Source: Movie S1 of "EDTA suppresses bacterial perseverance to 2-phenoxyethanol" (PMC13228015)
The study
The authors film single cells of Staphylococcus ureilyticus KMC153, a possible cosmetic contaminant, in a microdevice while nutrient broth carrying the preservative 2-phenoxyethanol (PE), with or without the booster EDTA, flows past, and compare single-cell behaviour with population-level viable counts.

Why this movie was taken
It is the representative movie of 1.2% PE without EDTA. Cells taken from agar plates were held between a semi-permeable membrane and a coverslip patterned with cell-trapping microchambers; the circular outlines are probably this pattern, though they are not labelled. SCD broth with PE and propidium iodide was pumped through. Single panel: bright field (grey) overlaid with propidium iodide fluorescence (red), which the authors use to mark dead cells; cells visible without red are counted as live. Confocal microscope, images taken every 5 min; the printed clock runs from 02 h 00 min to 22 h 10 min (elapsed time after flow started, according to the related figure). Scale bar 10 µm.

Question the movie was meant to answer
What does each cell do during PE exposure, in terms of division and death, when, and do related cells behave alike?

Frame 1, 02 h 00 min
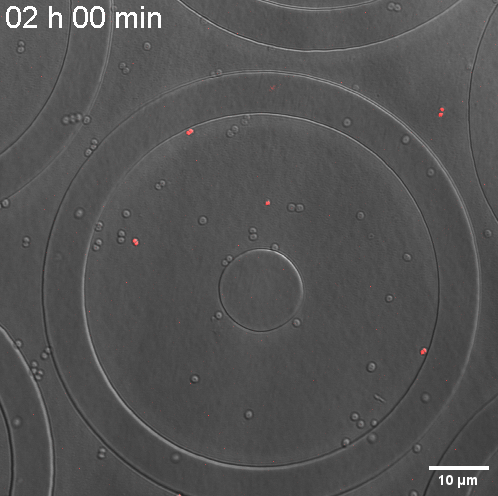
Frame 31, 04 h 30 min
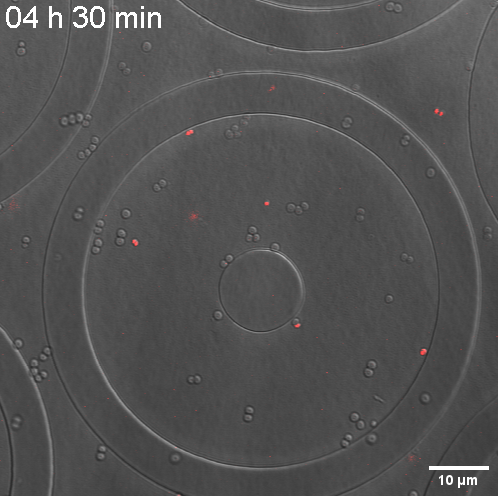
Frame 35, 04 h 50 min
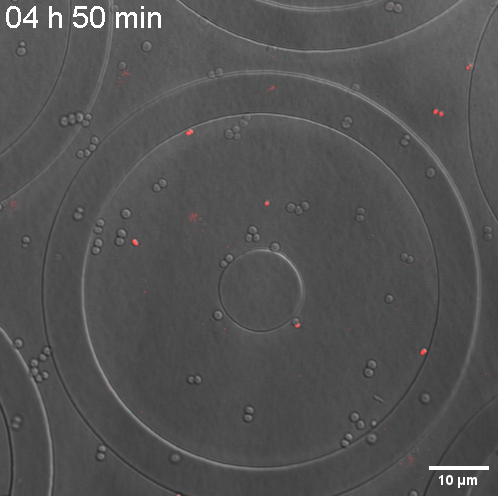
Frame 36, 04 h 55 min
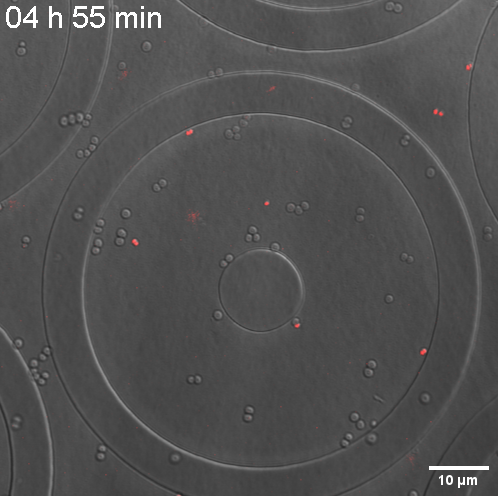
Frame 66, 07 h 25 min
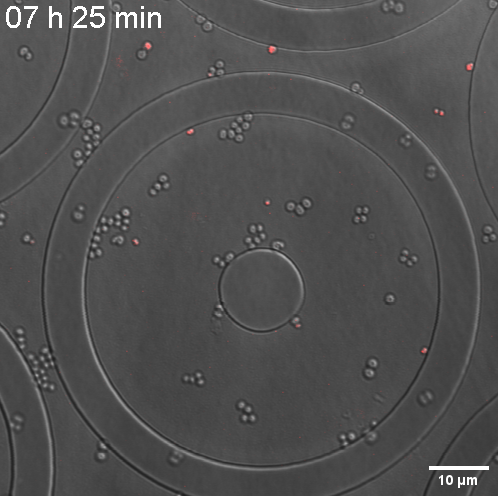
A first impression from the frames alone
Founders that fail to divide, or divide late, are among the earliest to die. Seen: the coccus at the upper edge of the left microcolony still looks single at 07 h 05 min while cells beside it multiply. It is then the first in that group to take up propidium iodide (about 07 h 35 min to 08 h 15 min). The isolated single nearer the central circle is undivided at 03 h 40 min and replaced by a diffuse patch by 04 h 15 min. The lower-right pair never divides and stains from 08 h 35 min to 09 h 20 min. The right-hand single divides only at about 09 h 10 min and both daughters stain by 11 h 50 min. Early-dividing groups around the central circle keep many dark cells to the end. Inference: the starting state of a founder, perhaps its energy reserve or envelope condition when taken from the plate, may set both its division lag and its survival. The notes treat these cases separately and do not link them. Caution: a cell that dies early has less time to divide.

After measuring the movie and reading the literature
Undivided bacteria died early; later lag predicted nothing
Under the preservative phenoxyethanol, 5 of 26 single starting bacteria died before ever dividing, but among the 21 that divided, how late they divided did not predict when their family first lost a cell.

The tests that would settle this claim, replicate fields, scoring blind to fate and a measure of cell state before exposure, could not be run. What could be run went against the graded part of the claim and is borderline for the rest.

The claim is that founders slow to divide in phenoxyethanol die first. Three of the four cases are real. The left-edge single never divides and stains at 07:35-07:45. The isolated single bursts between 04:00 and 04:05. The right-hand single divides at about 09:15 and both daughters are red by 11:45. The fourth is a misreading: the lower-right 'pair' is one cell that divides at 02:25, among the earliest, and both daughters still stain by about 09:05.

Of 26 clearly single founders scored by eye, 5 died undivided and 21 divided. Among the 21, first-division time told nothing about first death in the lineage (rho 0.05, p 0.82). By 11:45, 3 of 9 late and 2 of 12 early dividers had lost a cell (p 0.61). The authors' trees, digitised, give the same null for 26 dividers, but were selected by generation number and seem to include some of these cells.

Non-dividers are less clear. Eight of the first ten lineages to lose a cell were non- or late dividers (14 of 26 overall, p 0.051). Counting cells at risk at each death, 5 of 9 early deaths were undivided against 2.6 expected (p 0.051; 0.11 if two neighbours that lysed together count once). The trees give 5 of 10 against 2.75 (p 0.045). Their time-dependent hazard ratio for first lineage death points the other way, 1.45, and this movie's 0.34 is not significant.

The favoured reading is competing risk plus chosen examples; a fragile minority stays at about 30%. An undivided founder survives unstained in one published tree, a progeny cell also lysed at about 13:10, and in the EDTA movie only two spots become strongly red, though that is another condition.

The paper plots founders dying undivided (Fig S4) without linking lag to death. The nearest outside result found ampicillin killing of E. coli independent of single-cell growth rate. Energy reserve and envelope state were not measured, so cause is untested, and nothing here extends beyond one field of one strain.

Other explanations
(a) A fragile minority of plate-grown founders that neither divides nor survives (about 30%). For: borderline per-cell excess in movie and trees; 8 of first 10 affected lineages; several abrupt lyses; inoculum said to mix growth phases. Against: five deaths, two in adjacent cells at once (p 0.11 if counted once); landmark tests not significant; one undivided tree founder stays unstained to the end; lysis also hits a progeny cell at about 13:10.
(b) Graded founder state setting both lag and survival, the reader's idea (about 5%). For: late dividers at 09:15 and 06:30 lose cells soon after; 3 of 9 vs 2 of 12 by 11:45. Against: rho 0.05 in both data sets; early divider (371,367) is wholly stained by about 09:05; early divider (296,322) loses a daughter at about 03:25.
(c) Imaging artefact for the four events (below 2%). Against: left single reddens before the focus jump; lysis occurs in steady focus.
(d) Division itself protects: not separable from (a) here.

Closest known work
Nearest outside paper: PMC12864937 (opened, passages; same first author). Ampicillin on uropathogenic E. coli: most survivors were growing before exposure, 12 of 16 non-growing cells were killed, death rate did not track growth rate. Same: lack of growth does not protect, growth does not predict death. Differs: drug, Gram-negative, growth measured before exposure.
PMC13228015 (source, opened): trees hold the same kind of events; link not drawn or tested.
PMC11774018 (opened, passages): LL37 acts more slowly on non-growing E. coli although its MBC is lower.
PMC10896071 (opened, one passage): stationary-phase P. aeruginosa dies rapidly under levofloxacin, with explosive lysis and PI uptake; no lag test.
PMC6624276 (search opening only): pre-exposure expression and single-cell time to death.
Left as new: only an untested, borderline excess of deaths among undivided founders under phenoxyethanol.
Searches: checks.

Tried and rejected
Automatic lysis-cloud detection: not used for counts, as later detections are mostly dimly stained cells. Lysis confined to undivided founders: rejected by a progeny lysis at about 13:10. Weak red in Movie S2: not counted, dim in many cells at once. Automated red onset: replaced by visual onset where lineages drift or crowd. Doublets at frame 1, edge-cut founders and one small faint object were excluded from statistics; the excluded deaths lean towards the claim for non-dividers. Per-cell tests assume two cells per divided lineage, which understates progeny at risk and so is conservative. Tests not possible here: replicate fields, fate-blind scoring, exponential inoculum, pre-exposure membrane dye.

